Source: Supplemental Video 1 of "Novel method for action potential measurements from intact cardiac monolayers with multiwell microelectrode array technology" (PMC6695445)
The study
The authors grow beating cardiomyocyte monolayers on multiwell plates with flat microelectrodes in the floor. Such electrodes normally record an extracellular field potential; the authors study a signal they call the local extracellular action potential (LEAP), which can be induced electrically and sometimes appears without induction.

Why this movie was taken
It is the example of a LEAP that arose without induction, labelled "Spontaneous LEAP". Left: bright-field view (4x objective) of the unlabelled living cell layer; the black discs are electrodes and the black lines lead to them. Electrodes 34 and 33 are ringed in green at the start. Right: green voltage traces from electrode 34 (top) and electrode 33 (bottom). The meaning of the green numbers beside the electrode numbers is not stated. No drug or genetic treatment is mentioned. The cell source (probably human stem cell-derived cardiomyocytes), frame interval and scale are not given.

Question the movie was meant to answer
How do the cells move over and around the electrodes during beating, and how does this compare with the voltage recorded at each of the two electrodes?

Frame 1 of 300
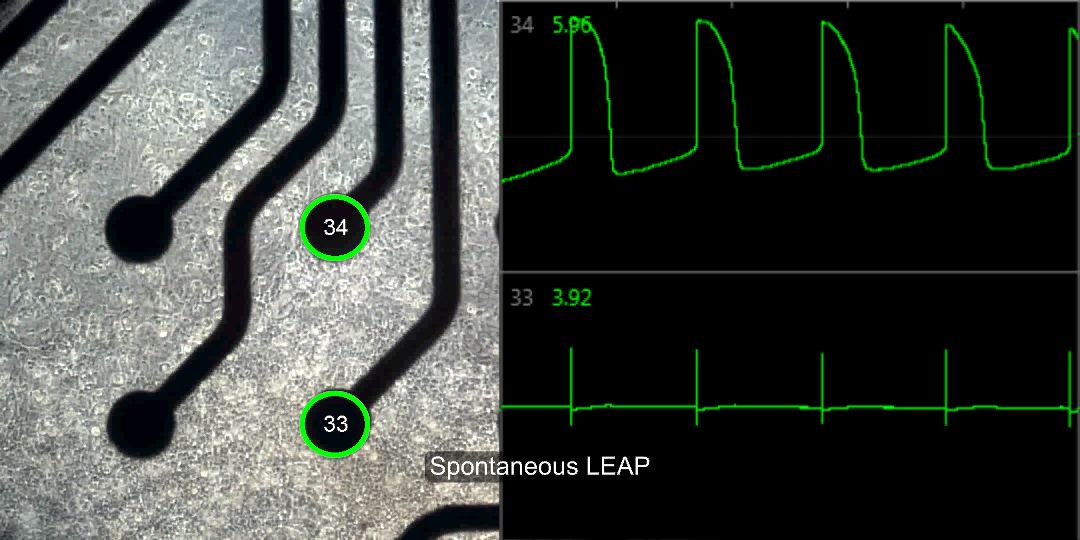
The cardiomyocytes here form a continuous living sheet that covers the floor between the electrodes. In such sheets, gap junctions pass excitation from cell to cell; sodium current drives the upstroke, calcium entry sustains the plateau and triggers contraction, and potassium currents repolarize the membrane. A flat electrode normally senses only currents in the cleft beneath the cells, giving a field potential. A LEAP needs tighter electrical coupling, probably through a better seal or a local breach in the membrane. The experiment asks whether cell movement around an electrode relates to which signal it records.

The sheet is already firing rhythmically, and the two electrodes report the same beats differently. At 34, each beat has a steep upstroke, a rounded plateau and a fast repolarization, followed by a slow climb to the next upstroke. That climb fits the pacemaker-like depolarization of immature cardiomyocytes, although recording filters can also bend a baseline. At 33, a sharp biphasic spike coincides with each upstroke and a low later wave probably marks repolarization, a conventional field potential. This matched timing suggests one shared excitation, with the difference lying at the cell–electrode contact. Contraction cannot be judged from one still, and the opaque discs hide the cells directly over them.

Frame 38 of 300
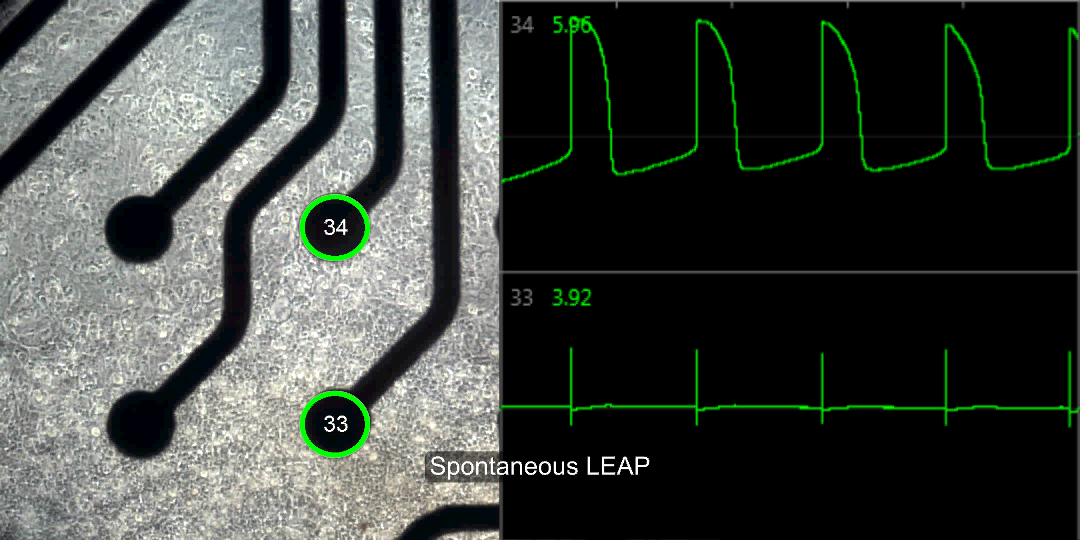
The sheet contracts for the first time here. It rests until about frame 25. By frame 28 the cells around 33 have shifted slightly toward 34, and by frame 32 the cells around 34 are moving away from that electrode on every visible side, reaching nearly full displacement by frame 38. The furthest-moving cells travel about a twentieth of an electrode diameter, while cells near the two unmarked electrodes and the electrodes themselves barely move. So the view of the cells is live, although both voltage traces stay fixed.

Contraction follows calcium release after the upstroke. In a closed sheet, cells that shorten pull on their neighbours, so outward movement on all sides of 34 probably means that cells over and beside it are stretched by stronger shortening farther out. A small lift of the sheet would also spread cells outward in this view.

The recorded upstrokes at 34 are almost evenly spaced and each is matched by a spike at 33, as expected of one shared excitation. The cells near both contacts therefore probably go through similar action potentials, with 34 coupled more closely to the membrane voltage.

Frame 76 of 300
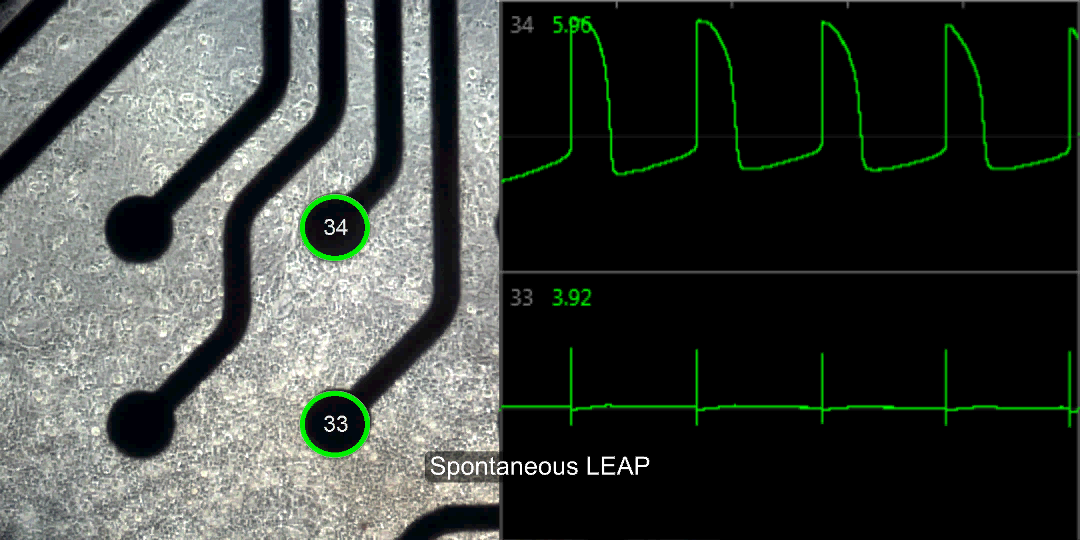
The sheet holds its first contraction and then relaxes. Cells around 34 stay displaced outward until about frame 46, then spring back, with most of the return done by frame 52 and rest reached by about 58. Cells close to 33, which have meanwhile swung slightly away from 34, are back by frame 48. The cells between the two overshoot toward 34 before settling, as expected if the patch around 33 lets go first while the patch around 34 is still recoiling. Relaxation normally follows calcium reuptake and cross-bridge detachment, with stretched neighbours and adhesions restoring cell length.

The displayed beats do not advance, so this contraction cannot be matched to one of them. They do suggest that the close contact at 34 is not perfectly steady: the LEAP peaks fall by several percent across the record, yet the spikes at 33 show no steady decline. In electroporated cardiomyocyte recordings, the action potential shrinks as the membrane reseals (PMC8433144), so slow resealing or loosening at 34 is a plausible guess, with baseline drift as another contribution.

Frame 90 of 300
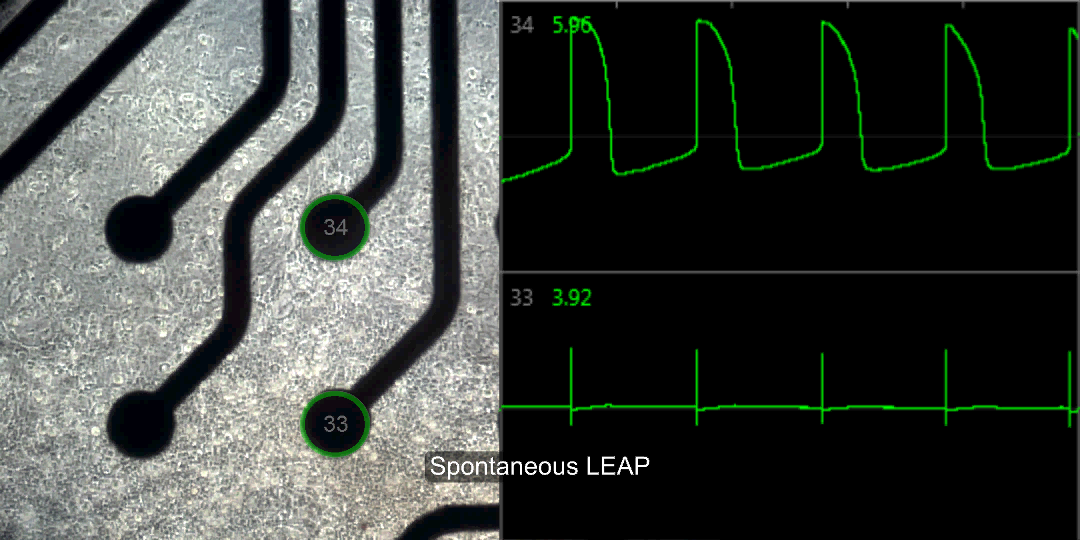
The sheet stays relaxed through this interval: cells around both electrodes keep the positions they returned to after the first beat. Only the electrode markers are fading, which does not report a loss of activity. This is the quiet part of the cycle, when cytosolic calcium is normally low and the myofilaments are relaxed while the membrane drifts back toward threshold.

The displayed LEAPs suggest when movement should fall. At 34, the cells stay depolarized for just under a third of each cycle and spend the rest in the slow climb, and the first visible contraction was likewise brief and followed by a long rest. In cardiomyocytes generally, calcium entering during the plateau triggers release from internal stores, so the sheet should shorten just after an upstroke and relax before the next. The duration of the LEAP barely changes from beat to beat although its height falls slightly, which fits the guess of loosening contact better than a shortening action potential. The later plateaus slope more, however, so some change in membrane currents, or filtering, remains possible.

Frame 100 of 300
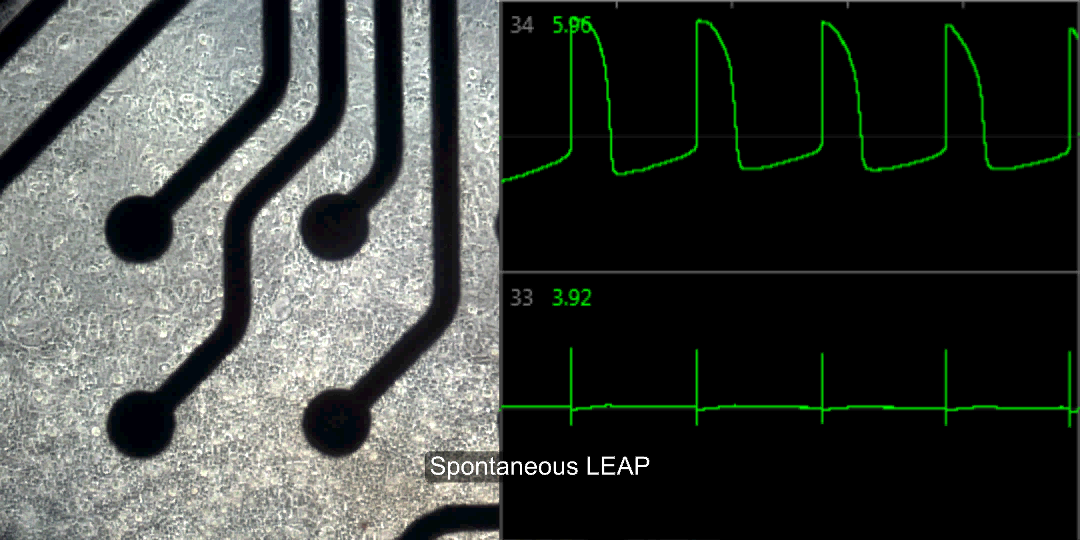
The sheet begins a second contraction at the end of this interval. It is at rest through frame 96, and by frame 100 the cells around 34 have already moved outward on every visible side, by roughly two-thirds of the full displacement seen in the first beat. Cells around 33 have made only a small shift toward 34. The step comes about 68 frames after the corresponding one in the first beat, so the layer is beating repeatedly, with the same uneven pattern. A fast rise of this kind fits calcium release after an upstroke, which switches on the thin filaments throughout a cell almost together.

With the rings gone, the cells can be followed up to the rims of both electrodes. The layer reaches each rim without an obvious gap, tear or cluster of rounded, detached cells, so nothing at this scale marks 34 as a site of gross damage. What marks it out is its mechanics: the surrounding sheet pulls away from it. Whether that strains the membrane over the metal cannot be seen, because the electrode hides the contact and a nanometre-scale breach would be invisible at 4x.

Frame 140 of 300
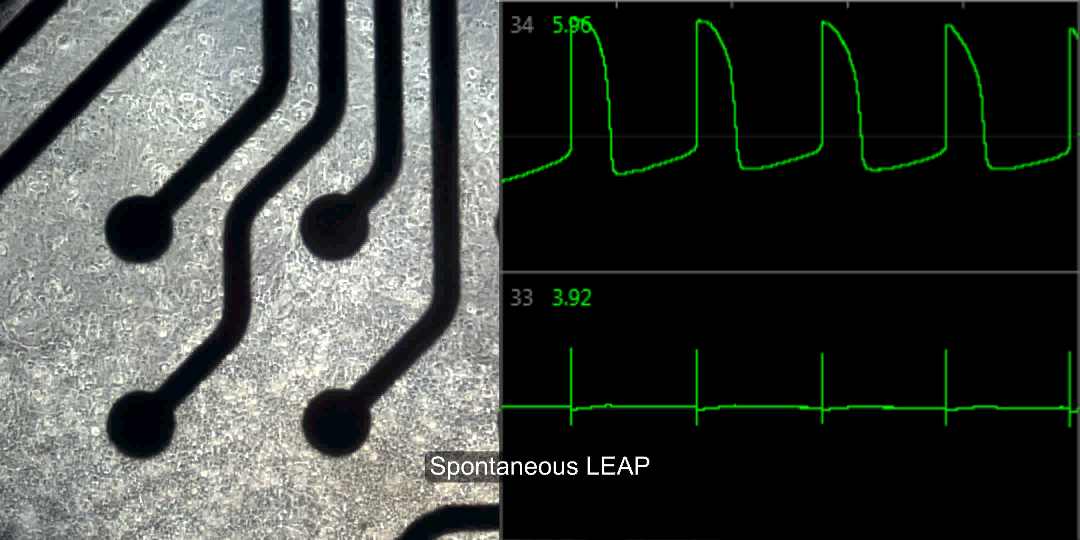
The sheet completes its second beat. Cells around 34 reach full outward displacement by about frame 106, hold it to about 113, pass half recovery near 120 and settle by about 132; from there to frame 140 they rest. Cells around 33 move several times less, first toward 34 and then away, and are back by about 116 to 120. The cells between briefly overshoot toward 34, as in the first beat. The repeat shows that this order belongs to the tissue: the patch around 33 lets go early and the patch around 34 recoils last.

Cells around 34 stay more than half displaced for about 20 frames of a roughly 70-frame cycle. The fixed record at 34 is depolarized past half-height for a similar fraction, about 28%. This supports reading the outward phase as contraction, since tension normally rises and falls with the calcium that each action potential admits. It compares durations only; individual beats cannot be paired.

The spikes at 33 vary slightly without steady decline, whereas the LEAP peaks keep falling, which favours a change in the contact at 34 over a sheet-wide loss of excitability.

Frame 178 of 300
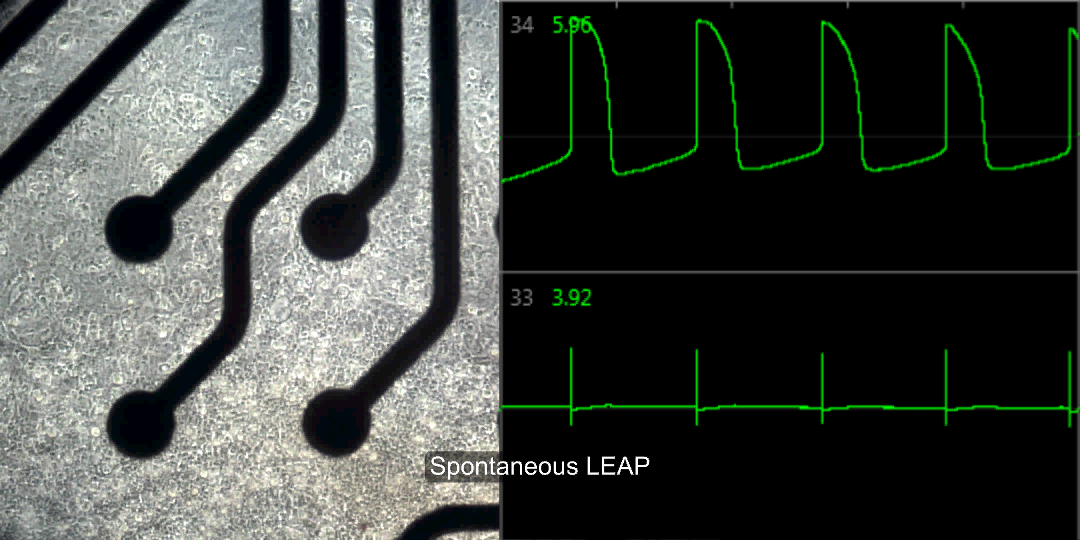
The sheet rests until about frame 166 and then starts its third contraction. At frame 170 the cells around 33 have already shifted toward 34 by nearly their full amount, while those around 34 have only begun to move outward. By 172 the outward movement is well developed, and by 178 it is nearly complete. The interval since the previous onset is again about 70 frames, as expected if one pacemaker region drives the layer.

The earlier start near 33 does not by itself show that excitation reaches 33 first. In stem cell-derived cardiomyocyte sheets, excitation can sweep across in one direction while contraction starts at several sites with varying delays (PMC7511828). Local differences in calcium release or stiffness could therefore set the order.

The slow climb in the fixed record at 34 steepens just before each upstroke, whereas a baseline recovering through a simple filter would usually flatten. This favours real depolarization, probably pacemaker-like inward current carrying the membrane toward sodium-channel threshold. Charge from neighbours that fired earlier could also produce it, so the cells over 34 need not be the pacemaker.

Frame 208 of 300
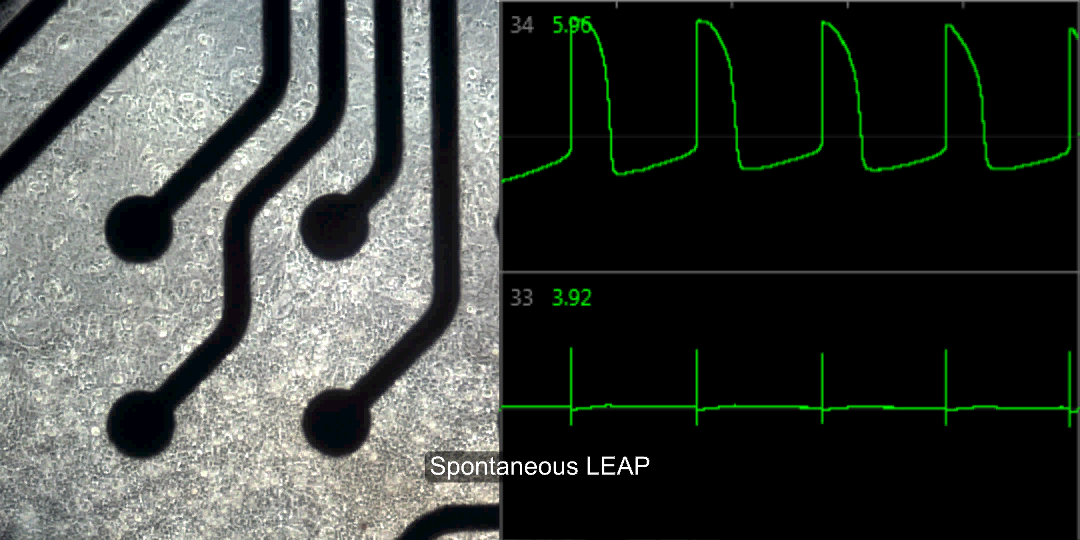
The sheet holds its third contraction and relaxes again. Cells around 34 remain pushed outward to about frame 186, are about half recovered by 191, and are nearly at rest between 198 and 206. The much smaller movement around 33 is over by about 188 to 191, so again the patch around 34 is last to recover. The rise took only a few frames and the return took longer, the usual asymmetry of a twitch, because calcium release is abrupt while reuptake and cross-bridge detachment are slower. By frame 208 the same cells lie in their starting positions, so the stretch around 34 is elastic and leaves no visible lasting displacement.

The fixed record shows why a LEAP is informative. Repolarization stays steep at 34 in every complete beat, but at 33 the late wave is distinct mainly in the first beat and then flattens until its end is hard to place. Sodium entry is fast and synchronized, giving a tall spike, whereas potassium-driven repolarization is spread over time and across neighbouring cells, probably leaving little net extracellular signal. Closer coupling at 34 instead follows the voltage change itself.

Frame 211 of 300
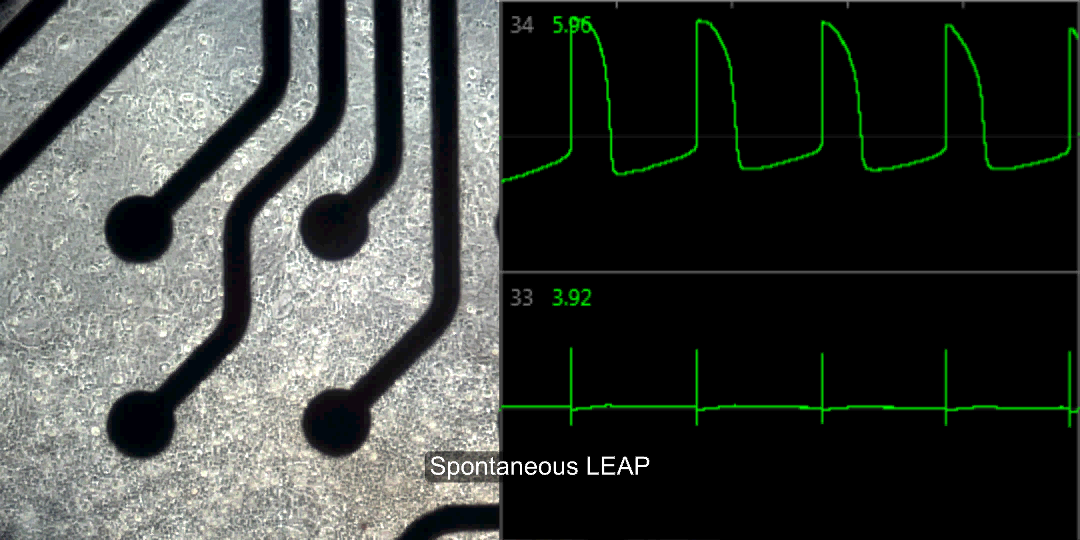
The sheet is at rest over these three frames. Small bright bodies, probably rounded cells or debris on the layer, keep their spacing from each other and from the electrode rims, and cells around 34 show only the last trace of settling after the third beat. The cell texture looks slightly crisper, but without displacement this is more likely image refresh than cells thickening as they shorten.

The quiet falls a few frames after relaxation finished, so it is early diastole rather than a failure to contract. At 34 the cells spend most of each recorded cycle in the slow climb, when cytosolic calcium has normally been pumped back into stores or out of the cell. The difference between 34 and 33 that appears during contraction vanishes here: both patches are equally still, as expected if the pull away from 34 depends on active shortening and not on slow spreading or drift of the sheet.

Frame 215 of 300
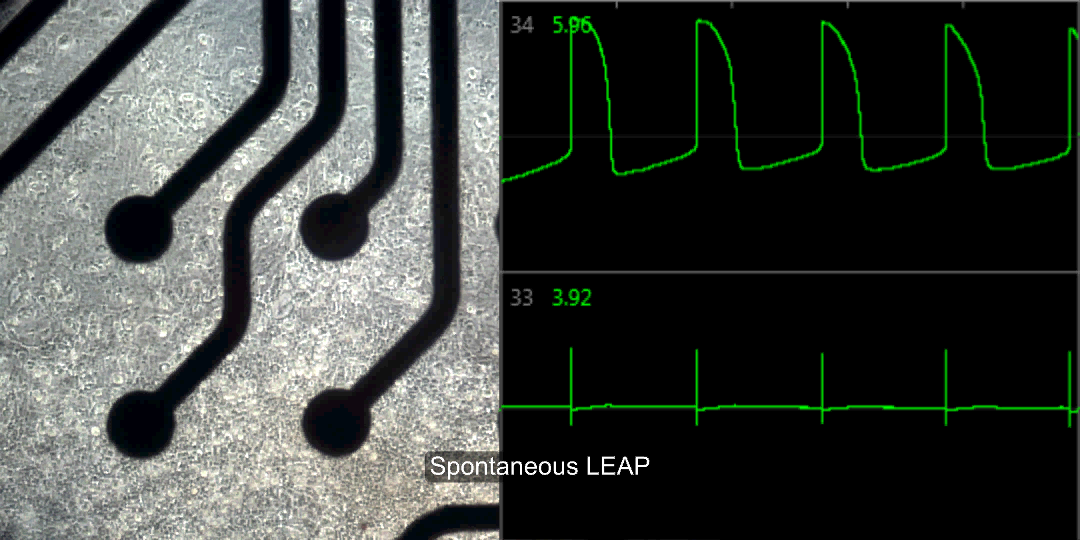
The sheet stays at rest across these four frames. Rounded bodies and cell outlines beside the rims of 34 and 33 keep their spacing, and the small changes in texture share no direction. The stillness belongs to the diastolic pause after the third beat, with the next contraction not yet due on the roughly 70-frame rhythm.

The fixed record allows a cautious check on the kind of action potential. Beats at 34 are spaced about 1.08 of the time divisions above the trace. If each division is one second, which is not stated, the layer fires about 55 times per minute and each LEAP lasts roughly a third of a second. The visible beats would match that rate if playback is close to 60 frames per second, which is also not stated. In stem cell-derived human cardiomyocytes, spontaneous rates and action potentials of this order are common, so the timing would fit membrane voltage, though it cannot by itself confirm the cell source.

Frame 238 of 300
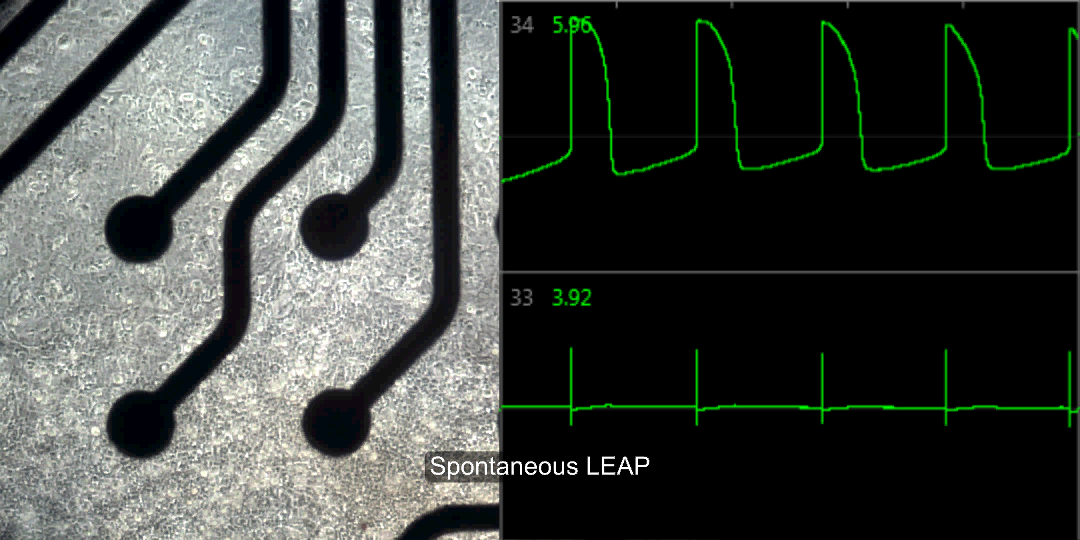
The sheet remains in its resting phase. Cell outlines and rounded bodies beside both electrodes keep their positions, and the fine texture varies only at the level of flicker. The tissue has now been still since about frame 206, the same kind of pause that separated the first three beats, so this is ordinary diastole and does not suggest that excitation has failed to trigger contraction.

Throughout such a pause the membrane at 34 would be expected to follow its slow climb, while myosin stays blocked from actin because troponin carries little calcium. The traces remain fixed, so the phase of the voltage in these frames is inferred from the rhythm and not read from the screen. The steady resting position also matters for the contact at 34. Between beats, cells around the electrode lie where they lay before, so any stretch of the membrane over it would be intermittent, whereas the recorded LEAP keeps its shape through several beats. Movement would therefore not need to hold the close contact open at each moment.

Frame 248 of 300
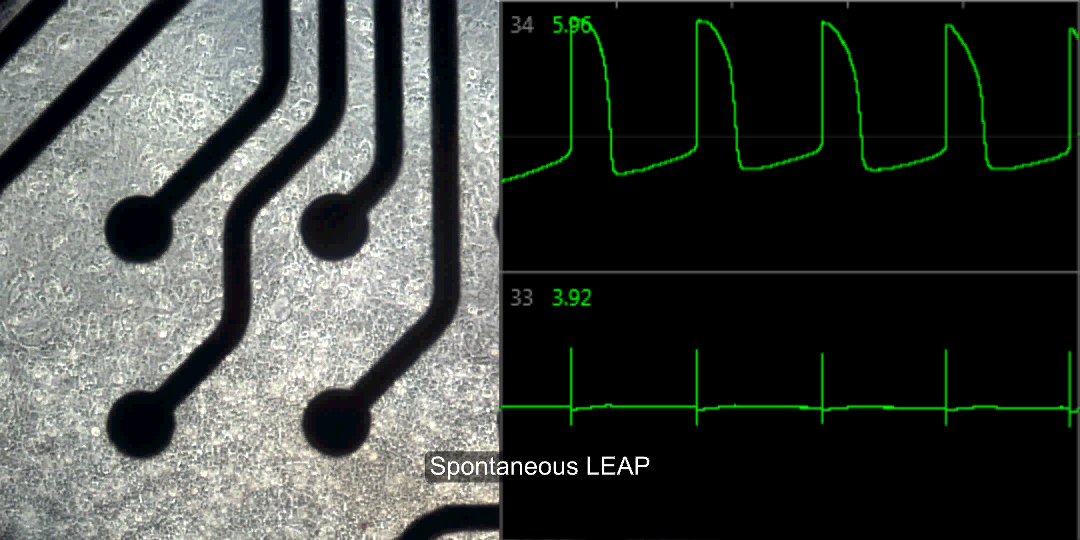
The sheet contracts for the fourth time. At frame 238 it is still relaxed, with fine drawn-out streaks in the cells beside 34. By 241 the cells around 33 have shifted toward 34, while those around 34 have barely moved. By 246 to 248 the cells around 34 are displaced outward on every visible side, and the streaks soften as a small round body and an oval cell outline beside the rim move away from it. The electrodes, and cells near the two unmarked electrodes, barely move, so this is tissue motion and not a shift of the camera.

The fast outward step is the contraction, coming about 70 frames after the previous one. Cells that shorten farther from 34 probably stretch the patch over and beside it, either because that patch pulls more weakly or because it is held less firmly to the floor. A local rise of the sheet could add to the outward spread. Because the traces do not advance, this beat cannot be assigned to a particular LEAP, nor shown to cause the close coupling at 34.

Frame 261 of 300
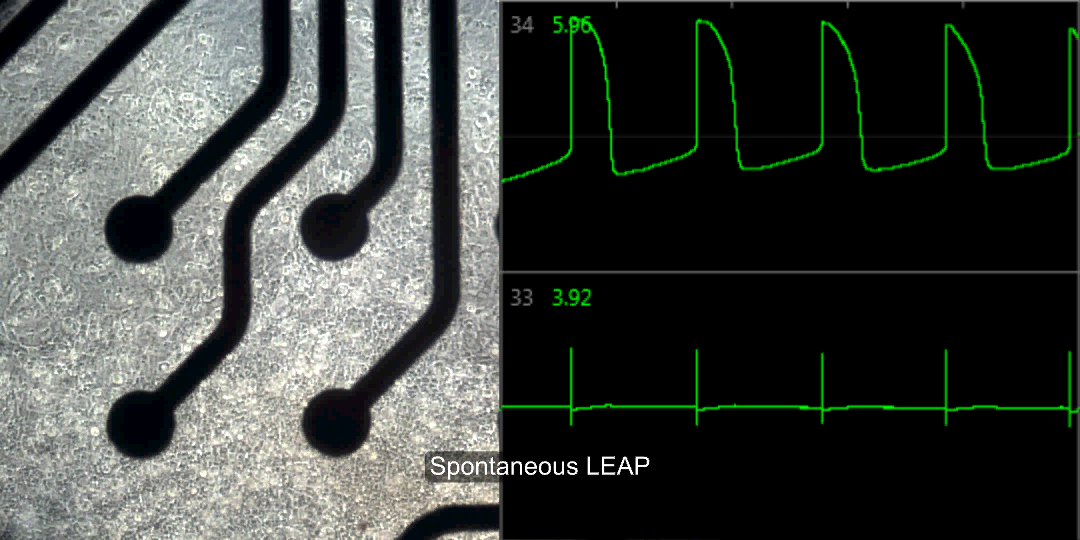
The sheet holds its fourth contraction and starts to let go. Cells around 34 stay displaced outward from frame 248, reach their furthest position near 255, and are only beginning to return by 261. Cells around 33 swing slightly away from 34 by about 255 to 258 and then fall back, and the cells between them reverse direction by 261. Comparing only the end frames would make the sheet look nearly still, but it is still in a contracted state.

Held tension of this kind is expected while cytosolic calcium remains high and cross-bridges keep cycling through the plateau. The sequence matches the earlier beats: the patch near 33 releases first, and the patch around 34 stays stretched a little longer. In other cultured cardiomyocyte sheets, a central region is the first to relax and has been suggested to be passively stretched (PMC7511828). Passive stretch could apply at 34 too, although here 34 is the last patch to recover, so its release probably depends on its neighbours giving up their tension.

